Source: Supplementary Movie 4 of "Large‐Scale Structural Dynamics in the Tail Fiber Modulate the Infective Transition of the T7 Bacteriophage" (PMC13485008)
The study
The authors use atomic force microscopy (AFM), high-speed AFM, molecular dynamics simulation and X-ray scattering to examine the structure and movements of T7 tail fibers. A fiber is a trimer of the protein gp17. It is L-shaped, with a thinner proximal section, whose N-terminal end normally joins the phage tail tube, and a thicker distal section; a kink separates the two.

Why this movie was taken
Still AFM images give only snapshots, so single fibers were followed over time. This is one recombinant, purified fiber without phage or tail tube, adsorbed to a coated mica surface and scanned in diluted PBS by high-speed AFM. There is no fluorescence: colour is height, from black (0) to white (5 nm). Single panel; clock printed in seconds, 0.0 to 122.8 s. Scale bar 20 nm. The methods give about 10 frames per second on an 80 x 80 nm area in general; the file repeats frames, so use the clock.

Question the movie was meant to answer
Does the shape of an isolated fiber change over about two minutes, and if so, in which part and how?

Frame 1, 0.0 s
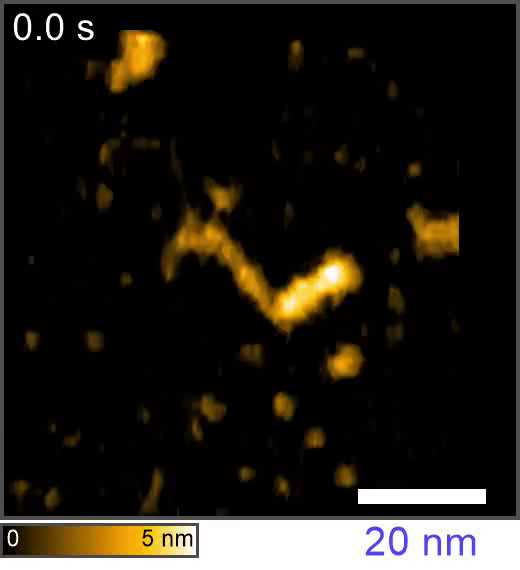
This is a single T7 tail fiber, a trimer of gp17 whose three chains run side by side along its length. On the phage, six such fibers are anchored to the tail by their N-terminal ends. Work on whole virions led to the proposal that they bind reversibly to the capsid or to the host surface, aiding the search for a receptor (PMC9569847), lipopolysaccharide on *E. coli*. That search needs a stiff receptor-binding end and some compliance elsewhere. Isolating the fiber on mica lets the authors ask where that compliance lies, driven by thermal motion with no phage or host attached, though surface adhesion and the scanning tip may restrain or nudge it.

At the start the fiber is intact and L-shaped, its two sections meeting at roughly a right angle. The distal section is straight, compact and close to 5 nm high, tallest near the kink and at its tip. The proximal section is thinner and only about 2 nm high, as expected if it is the slender bundle of three helices, a coiled coil, that the study's structure model predicts. It runs straight from the kink for about 16 nm, then ends in low lobes that spread apart, with a small one set off to the side. In the model each chain begins with its own folded domain beyond the coil, so these lobes are probably N-terminal domains lacking their tail-tube partner, although adsorbed material could contribute. One frame shows a conformation, not yet movement.

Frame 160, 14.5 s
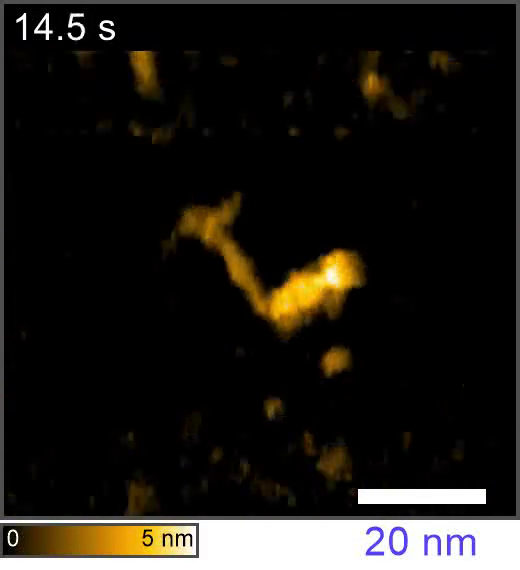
The fiber shows its flexibility mostly at the free N-terminal end, while the rest of the trimer holds its fold. Over these 14.5 s the lobes at the end of the proximal section keep rearranging: they spread, draw together and fork around the knob that ends the shaft, and finish as a bend with a short side branch. A low lobe beside them looks joined to the fiber at some moments and separate at others. Three N-terminal domains, each folded but free to move on a thin link to the coiled coil, would explain this, because the links would often be too thin or mobile to trace. Adsorbed protein touching the end remains possible.

The distal section keeps its length and straightness, with its tip usually the tallest part, as expected of a stiff, folded trimer. Its broader outline at the end also appeared briefly earlier and is probably a tip effect, not unfolding. The kink stays near a right angle, wavering by about 4° without a net trend, so this interval does not yet show hinging there. Surface adhesion may be damping it.

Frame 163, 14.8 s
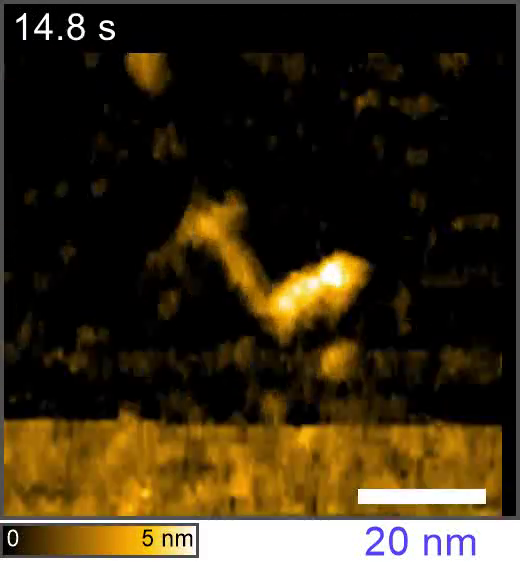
The fiber does not change its conformation measurably in these 0.3 s. The kink stays near a right angle, the distal section keeps its length and direction, and the proximal section still runs straight to a forked N-terminal end. The abrupt raised band below the fiber spans the scan with a straight edge, so it is a height-baseline jump, not protein arriving on the mica.

The distal trimer now reads taller along its length, with a row of peaks between kink and tip. Because the bare surface also reads higher in places, this is probably mostly the same offset, not swelling or refolding. At the N-terminal end the side branch looks blunter, and a low strand reaches a little further out on the opposite side. Loose chains could shift this quickly, but a raised baseline would also make faint segments easier to see, so this frame adds little evidence for movement there.

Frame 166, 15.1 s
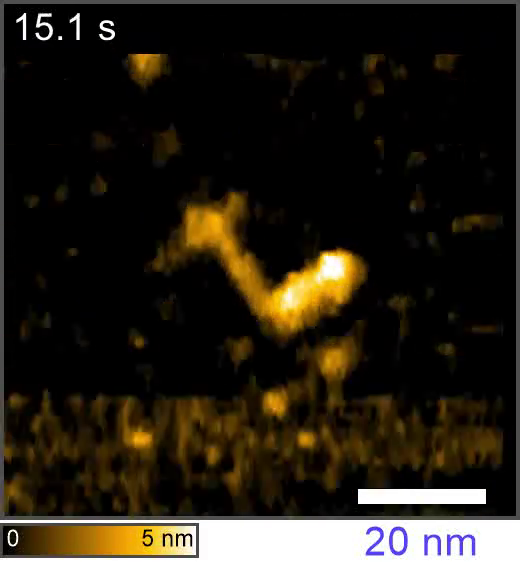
The fiber holds its conformation over these 0.3 s. Both sections keep their length and direction, and the kink stays near a right angle, so there is still no sign of hinging. The raised band below the fiber has mostly faded, which fits a recovering height baseline rather than protein leaving the mica.

As the baseline settles, the distal trimer loses its row of peaks and returns to two high regions, next to the kink and at the C-terminal tip. This supports reading the earlier rise as mostly offset, with the fold intact.

At the N-terminal end, the bend looks like a more compact knob and the side branch slightly thinner, changes no larger than the usual flicker there. The low strand on the opposite side is still present even though the background has dropped, so it is probably real material, either a loose N-terminal segment or protein adsorbed beside it, and not just a product of the raised baseline.

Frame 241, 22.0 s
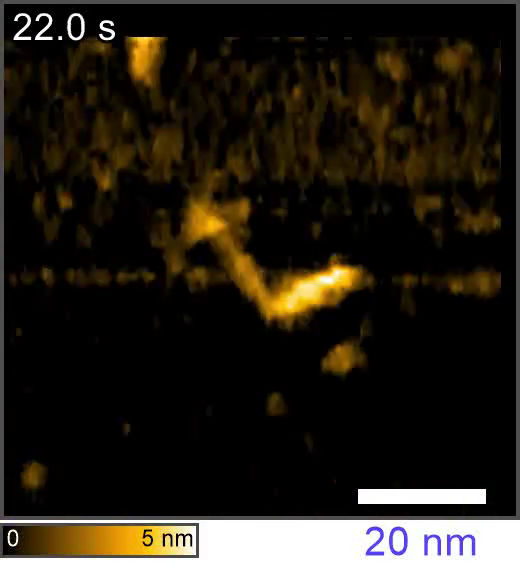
The fiber keeps flexing mainly at its free N-terminal end, while the folded trimer stays rigid over these 7 s. The end of the proximal section goes from a compact knob to a fork, then a hook, and finally a low, splayed triangle. The low material beside it gathers from a strand into a lobe, separates from the fiber by a gap, then joins it again. Returning repeatedly to the same place suggests a loosely tethered N-terminal segment whose linker is often too thin or mobile to trace, though adsorbed protein touching the end could look similar.

The proximal shaft stays straight up to the kink. The distal section swings by only a few degrees, and although the kink looks slightly more open at 22.0 s, this is within its earlier wavering, so it is not yet hinging. The distal trimer looks slimmer and lower now, but adsorbed material nearby also shrinks and the background there darkens, so this is probably a baseline shift, not a change in its fold.

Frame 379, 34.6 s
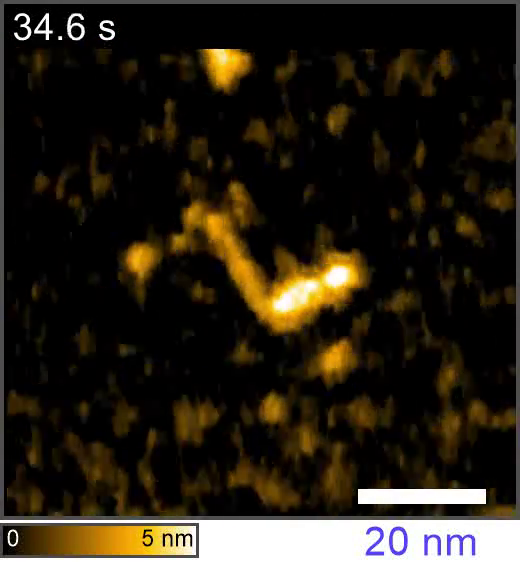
The fiber's N-terminal end makes its widest excursions so far, while the folded trimer stays rigid. After 24.2 s, when the whole fiber reads low and then recovers (probably a baseline dip), the end extends a curved arm about 12 nm long at 26.1 s. It then becomes a knob linked to a small lobe, a fork without that lobe, and a frayed clump. At 34.6 s the lobe is back, about 12 nm out, with low beads bridging most of the gap. The continuous arm and the bridge strengthen the case for a tethered N-terminal segment on a flexible linker. Material also flickers on the opposite side, so more than one gp17 chain may be splaying. Other adsorbed material shifts on the mica too, so a visiting protein is not excluded.

The proximal shaft remains straight. The kink looks more open only during the baseline dip and is near a right angle again at 34.6 s, which does not establish hinging. The distal trimer regains its high regions beside the kink and at the C-terminal tip, supporting a baseline cause for its earlier slimming.

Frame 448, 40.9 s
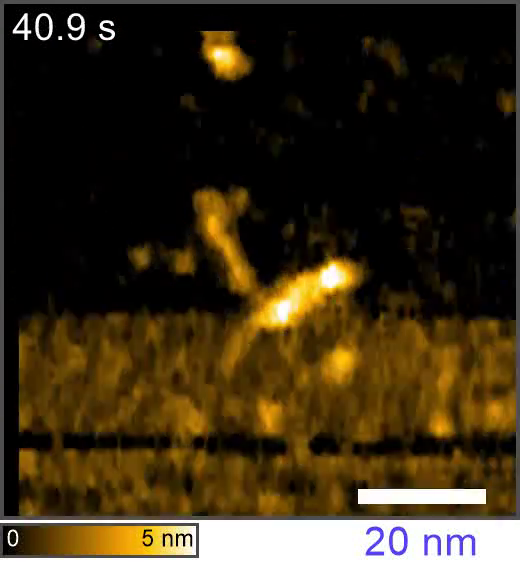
The fiber gives a possible first sign of movement at the kink. Until 39.8 s it is a continuous L, with motion mainly at the N-terminal end: a thin arm reaches toward the side lobe at 35.7 s, then shortens, frays and broadens. At 40.9 s the proximal section narrows and fades where it should join the kink, while a strand about 10 nm long leaves the kink on the other side, within about 10–15° of the line of the distal section.

Because AFM builds each image line by line, this could be the proximal section caught swinging out to a nearly straight fiber, recorded partly in its old position and partly in a new one. However, the strand stands only about 1 nm above the raised band around it, less than half the height of the proximal shaft. A gp17 segment peeled loose or adsorbed protein would also fit, and low material lay beside the outer side of the kink for a few scans near 26 s too. The raised band, a baseline jump, covers exactly this area and may simply expose faint material. Later scans must decide.

The distal trimer stays straight and tall, so its fold appears to hold.

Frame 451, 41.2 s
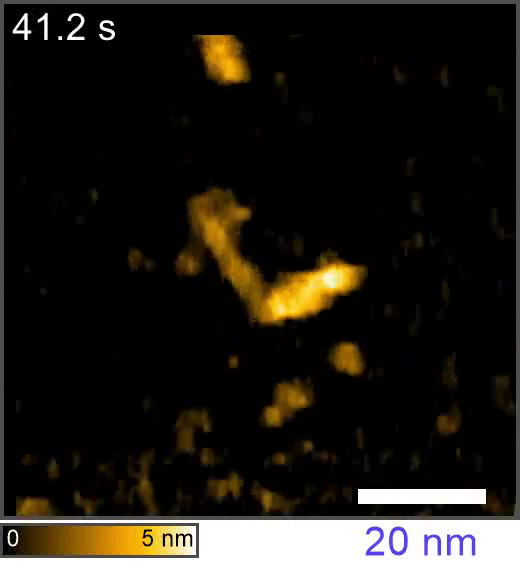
The fiber is a continuous L again within 0.3 s. The proximal section rejoins the kink at its old, nearly right angle, and the extra strand has gone, leaving only a small low spot near where its far end lay. So no lasting change of shape occurred. A swing out and back within one or two scans is still possible, since the strand lay in scan lines below those that recorded the proximal section, and the same study reports that another isolated fiber opens rapidly to nearly 180°. A briefly detached gp17 segment or adsorbed protein shifted by the tip would also fit, and the baseline has dropped enough to hide faint material.

The distal trimer keeps its length and lies within a few degrees of its earlier direction, so its fold survived whatever happened. Its lower peak beside the kink probably reflects the falling baseline. At the N-terminal end, the fork fills into a broader clump and the side lobe lies closer to the shaft, continuing the usual rearrangement of the N-terminal domains.

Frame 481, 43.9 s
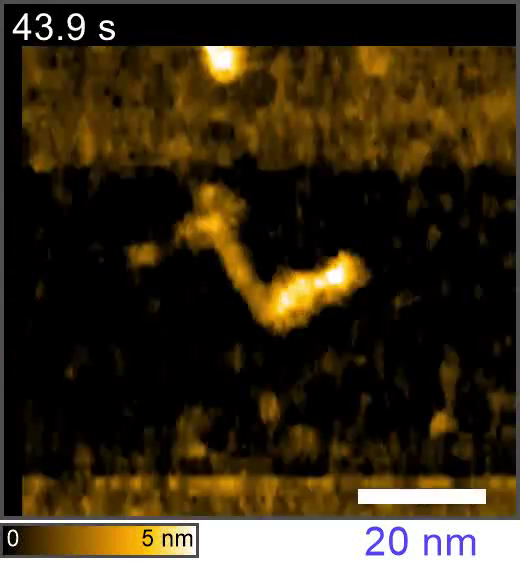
The fiber's N-terminal end keeps rearranging while the kink holds. Over these 2.7 s its loose segments go from a broad clump to a fork, a frayed tuft and a triangle, then at 43.9 s to a rounded end with a short arm. The thin, tapered end at 42.5 s coincides with darkening of the surrounding surface and a smaller neighbouring particle, so it is probably mostly a baseline dip, not loss of the N-terminal chains.

The arm points at the side lobe, about 12 nm from the shaft, but a gap of a few nanometres remains. The lobe is visible even when the clump is not, so it could be a surface-pinned chain end on an unresolved linker or a separate adsorbed protein.

The proximal section stays joined to the kink near a right angle, and the strand seen at 40.9 s does not return, which weakens the case for sustained hinging. The distal trimer keeps its length; its narrower waist at 43.9 s is within earlier flicker.

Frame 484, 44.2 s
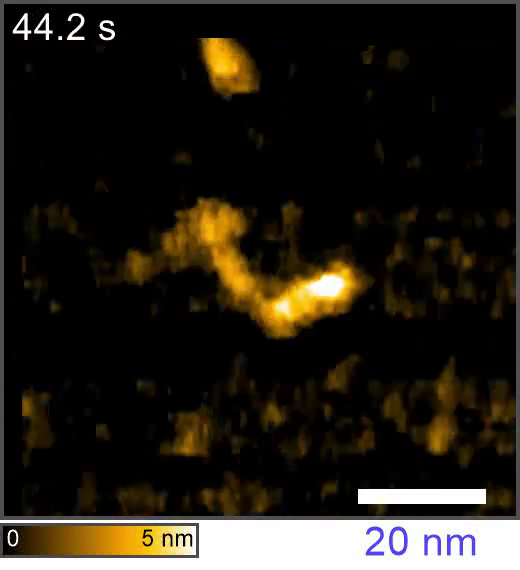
The fiber's loose N-terminal end rearranges again within 0.3 s, while the folded trimer keeps its L shape. The rounded end and short arm merge into a broad, frayed clump, and low, patchy material now spans the gap of a few nanometres to the side lobe. This fits a flexible gp17 linker becoming resolvable for one scan. However, specks also appear on bare mica at the same level, as does a faint strand between the two sections, so a locally higher baseline may be exposing weak material. The bridge is therefore only modest support for a tether.

The clump's apparent retreat toward the kink is about 2 nm, but the lobe and neighbouring particles shift similarly, so this is mostly drift, not shortening of the shaft. The proximal section stays continuous with the kink, which looks only a few degrees more open, within its earlier wavering. The distal trimer loses its narrow waist and keeps its high regions near the kink and C-terminal tip, so its fold appears unchanged.

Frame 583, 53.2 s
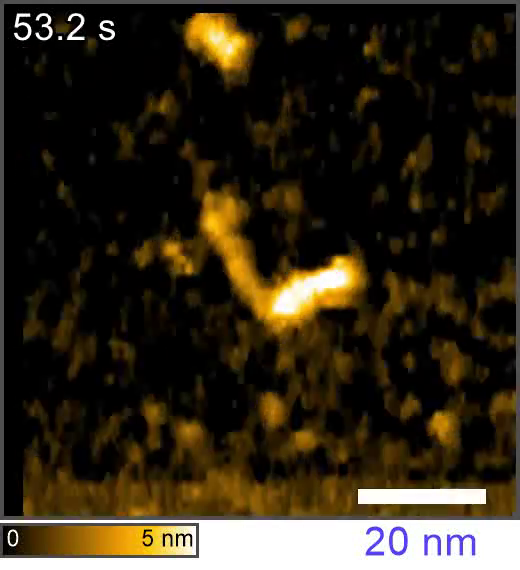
The fiber's N-terminal end reaches out in two directions over these 9 s, sometimes at once, while the folded trimer stays L-shaped. From 45.8 s a thin arm grows out of the forked end toward the side lobe. It nearly bridges the gap as a string of beads by 47.2 s, is missing at 48.0 s, and is almost continuous again at 50.2 s. By 51.9 s the arm has gone, and a low strand several nanometres long extends roughly along the line of the shaft. At 52.4 s the arm is back beside that strand, so one segment has not simply let go of one place and settled in the other. At 53.2 s the strand persists and the lobe is visible but separated from the shaft.

The arm appears on both dark and raised backgrounds, so it is probably real. Two extensions present together fit N-terminal domains of different gp17 chains, each on its own flexible link and touching the mica in its own place. The repeated reconnection at the same spot strengthens the case that the side lobe belongs to the fiber, although separate adsorbed protein that the chain keeps touching is not excluded.

The kink remains near a right angle. The distal section's more uniform height at 53.2 s probably reflects the raised baseline.

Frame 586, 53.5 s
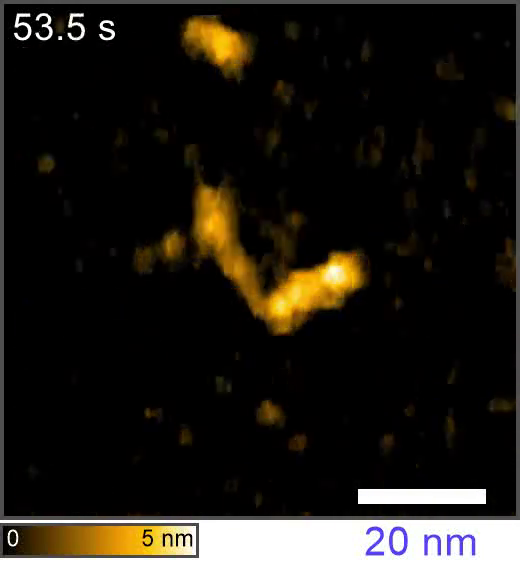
The fiber holds its L shape over these 0.3 s, with both sections joined and the kink within its earlier wavering. The surface background has dropped sharply, and the distal trimer loses its uniform height, returning to high regions beside the kink and at the C-terminal tip. Its length is unchanged, which supports reading the 53.2 s profile as a baseline offset, not a change in fold.

At the N-terminal end, the rounded knob becomes a longer, blunt clump, and the low strand beyond it thins to a faint thread and an isolated spot near its former far end. The loose gp17 chain may have partly folded back onto the shaft, but the lower baseline could also hide its thinnest stretch. The side lobe stays in place with its gap to the shaft, so it is real material, though still not shown to be tethered. Faint material between the two sections also survives the drop, but it is too patchy to assign to the fiber.

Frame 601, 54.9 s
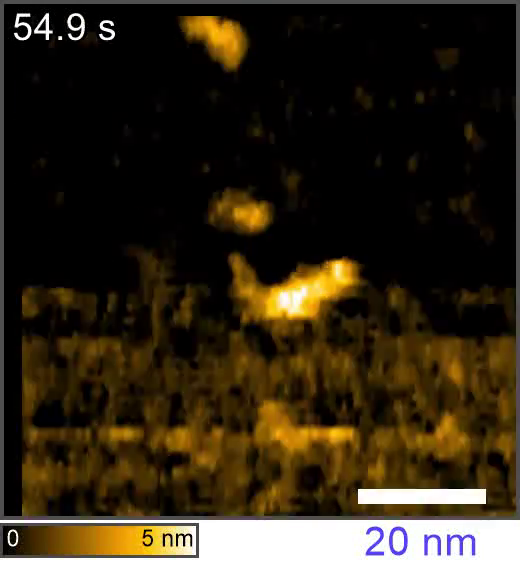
The fiber now bends within its proximal section, its first change of shape that outlasts a single scan. The shaft is gently curved at 53.8 s. By 54.1 s it folds about 9 nm from the kink, roughly halfway along, and its N-terminal half leans toward the distal side. The bend is continuous at 54.3 s, then faint and interrupted; at 54.9 s a short stub remains on the kink and the N-terminal clump lies beyond a gap of 3–4 nm. Because the clump stays close by, the connection is probably too mobile or thin to resolve, although breakage is not excluded.

Flexibility therefore extends beyond the loose N-terminal chains into the shaft, perhaps at a weakly packed stretch of the trimer. The side lobe and the thread disappear by 54.1 s, so losing surface contacts may have freed this half; a push from the tip is also possible.

The distal trimer stays straight, and the kink opens only modestly. Its brighter base at 54.9 s coincides with a baseline jump.

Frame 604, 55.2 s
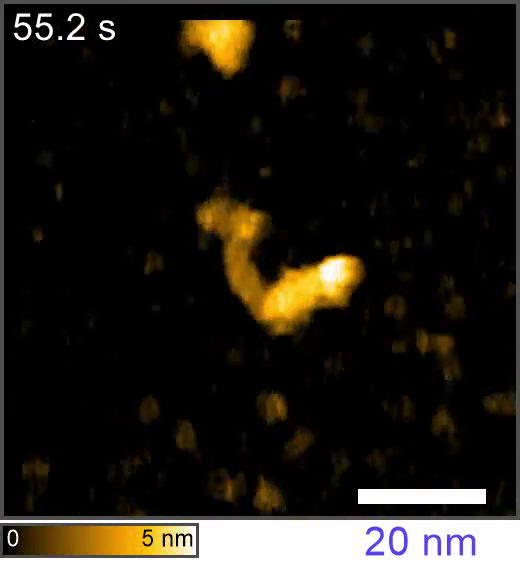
The fiber is one continuous molecule again within 0.3 s. The proximal shaft runs from the kink through the former 3–4 nm gap into the N-terminal clump, which has stayed where it was. This makes breakage at 54.9 s very unlikely. That stretch of the gp17 trimer was probably moving too fast to trace, or was hidden by a baseline dip in those scan lines.

The bend itself persists: about 9–10 nm from the kink, the shaft curves smoothly and its N-terminal half leans toward the distal side. Its return at the same place supports a compliant region within the proximal section, although contact with the surface could be holding the curve. The loose end now spreads away from the distal side as a low, broad clump.

The kink is near a right angle, so the shape change lies in the shaft rather than there. The distal trimer stays straight, and its bright base fades with the falling baseline, leaving the C-terminal tip tallest.

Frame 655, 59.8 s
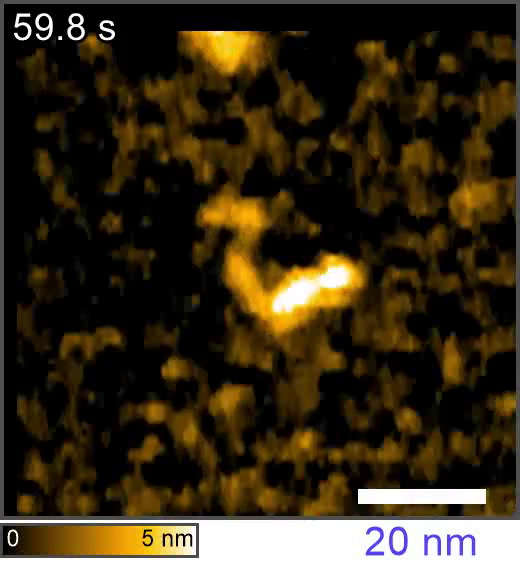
The fiber keeps its bent shape for these 4.6 s, so the bend within the proximal section is a lasting conformation rather than a brief fluctuation. The shaft narrows and reads lower about 10–12 nm from the kink, opens into a gap of 2–3 nm at 58.2 s, then is traceable again by 59.0 s. Because the N-terminal clump stays in place throughout, this stretch is probably a weakly packed, mobile hinge in the gp17 trimer, with surface contacts holding the segments on either side.

The kink stays near a right angle and the distal trimer keeps its length. Its brighter core at 59.8 s coincides with a raised baseline over the whole surface, so it does not indicate refolding.

A separate particle appears far from the fiber at 56.0 s, and one lies about 5 nm from the C-terminal tip at 57.4 s but is gone by 58.2 s. Loose material therefore does visit this surface, which strengthens the alternative that the earlier side lobe was adsorbed protein.

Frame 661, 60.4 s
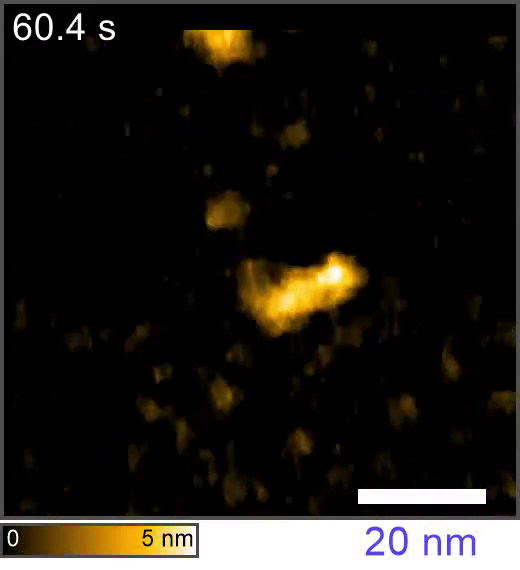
The fiber's proximal section abruptly collapses, with the middle of the shaft sinking almost to the level of the mica. At 60.1 s it is still a continuous curve into the N-terminal clump. By 60.4 s a gap of about 5 nm separates a low, streaky stub from the clump. The baseline also drops at this moment, but that is not enough to explain the loss: scans a few seconds earlier with an equally dark surface showed the middle of the shaft about 2 nm high, and now it reads 0.5 nm or less. The stub falls from about 2 to 1.3 nm and the clump also loses roughly a third of its height, while the distal section stays within its usual range.

A coiled coil of three helices would stand about 2 nm high, whereas single loosened chains would be close to the present level. The proximal trimer has therefore probably begun to uncoil or unfold, starting at the stretch that had bent and thinned, although breakage or a shaft moving too fast to trace would also look like this. The stub leans slightly toward the distal section, but its streaks make the angle unreliable, so this is not good evidence of hinging. The baseline jump just before may mark a change in tip force, which could have pulled the helices apart.

The distal trimer keeps its length, so its fold appears intact.

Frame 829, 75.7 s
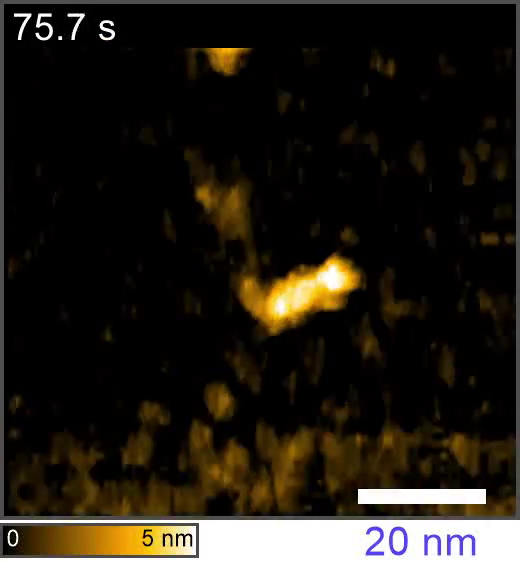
The fiber's proximal section stays collapsed throughout these 15 s, so the loss of height at 60.4 s was a lasting structural change. A faint strand from the kink to the N-terminal clump is traceable at 62.8 s and a thin thread at 75.7 s, and low patches appear between, but none regains the former shaft: the middle stretch stays at about 0.5 nm, against 2 nm before, even where the surface baseline is the same. The gp17 chains there are probably uncoiled and only sometimes resolved. The surviving thread makes complete breakage less likely.

Next to the kink a stub of about 8 nm persists at roughly half its former height, pointing close to the old direction of the shaft, with no lasting lean. This part of the coiled coil probably remains partly folded, held by its junction with the distal domains. The N-terminal clump stays in place but low and variable, broad, then lobed, then drawn out away from the kink, which suggests domains spread on the mica and no longer gathered at the end of a firm shaft.

The distal trimer keeps its length and direction at unchanged height, and the kink remains near a right angle as far as the stub shows it. The briefly pointed C-terminal tip at 73.2 s is blunt again at 75.7 s, so its fold appears intact.

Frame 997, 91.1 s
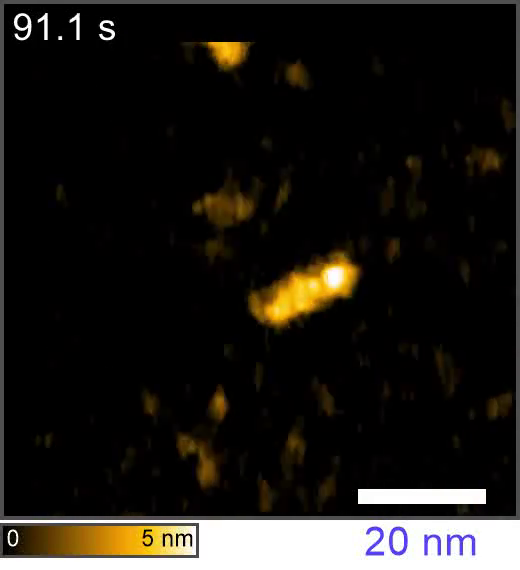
The fiber loses more of its proximal section: the loosening now reaches into the stub beside the kink. From about 76.5 s to 80 s the stub shrinks from about 8 to 6 nm and from about 1.3 to 0.6 nm in height, and it stays low from then on. The distal section and the surface baseline hardly change, so this is probably a second step of uncoiling, spreading from the middle of the shaft toward the folded distal domains.

A thin thread still nearly reaches the N-terminal clump at 83.4 s, and the short stub remains in most scans up to 88.6 s. At 91.1 s it is missing and only the distal section is clear, about 10 nm from the clump. Because a nub was still visible 0.3 s earlier, that single scan shows flicker of low, mobile chains and is not itself a new step. Breakage cannot be excluded, although earlier threads joined the two ends and the clump stays in place, changing only from drawn-out to broad and flat.

The distal trimer keeps its length and direction, with its C-terminal tip tallest. Its kink-side peak is lower at 91.1 s, but that end has flickered before, so unfolding there is not established. The compact distal domains resist whatever is loosening the shaft.

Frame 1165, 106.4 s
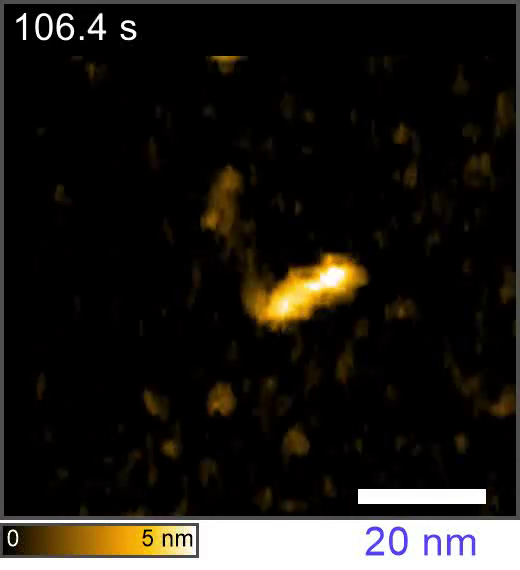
The fiber's proximal section stays uncoiled, but a thin thread between kink and N-terminal clump is sometimes resolved, which argues against breakage. A short stub stands on the kink at 93.5 s, and by 98.7 s a thread runs most of the way to the clump. At 101.2 s it nearly spans the former 10 nm gap, and it fades partly at 103.9 s. A low, patchy strand reaches the clump at 106.4 s but was absent 0.3 s earlier, so its arrival is a flicker, not a steady recovery. The thread appears even where the bare surface stays dark, so a raised baseline alone does not explain it.

The shaft does not rebuild. Its middle stretch remains at about 0.5 nm and the stub at about 0.6 nm, a small fraction of the height of the original shaft. The gp17 chains are therefore probably stretched or loosely strung between the folded distal domains and surface contacts at the clump, fluctuating too fast to image fully. The clump alternates between rounded, drawn-out and triangular forms.

The distal trimer keeps its length, direction and height, and its kink-side peak returns by 106.4 s, which argues against unfolding there. The lasting change therefore lies in the proximal section.

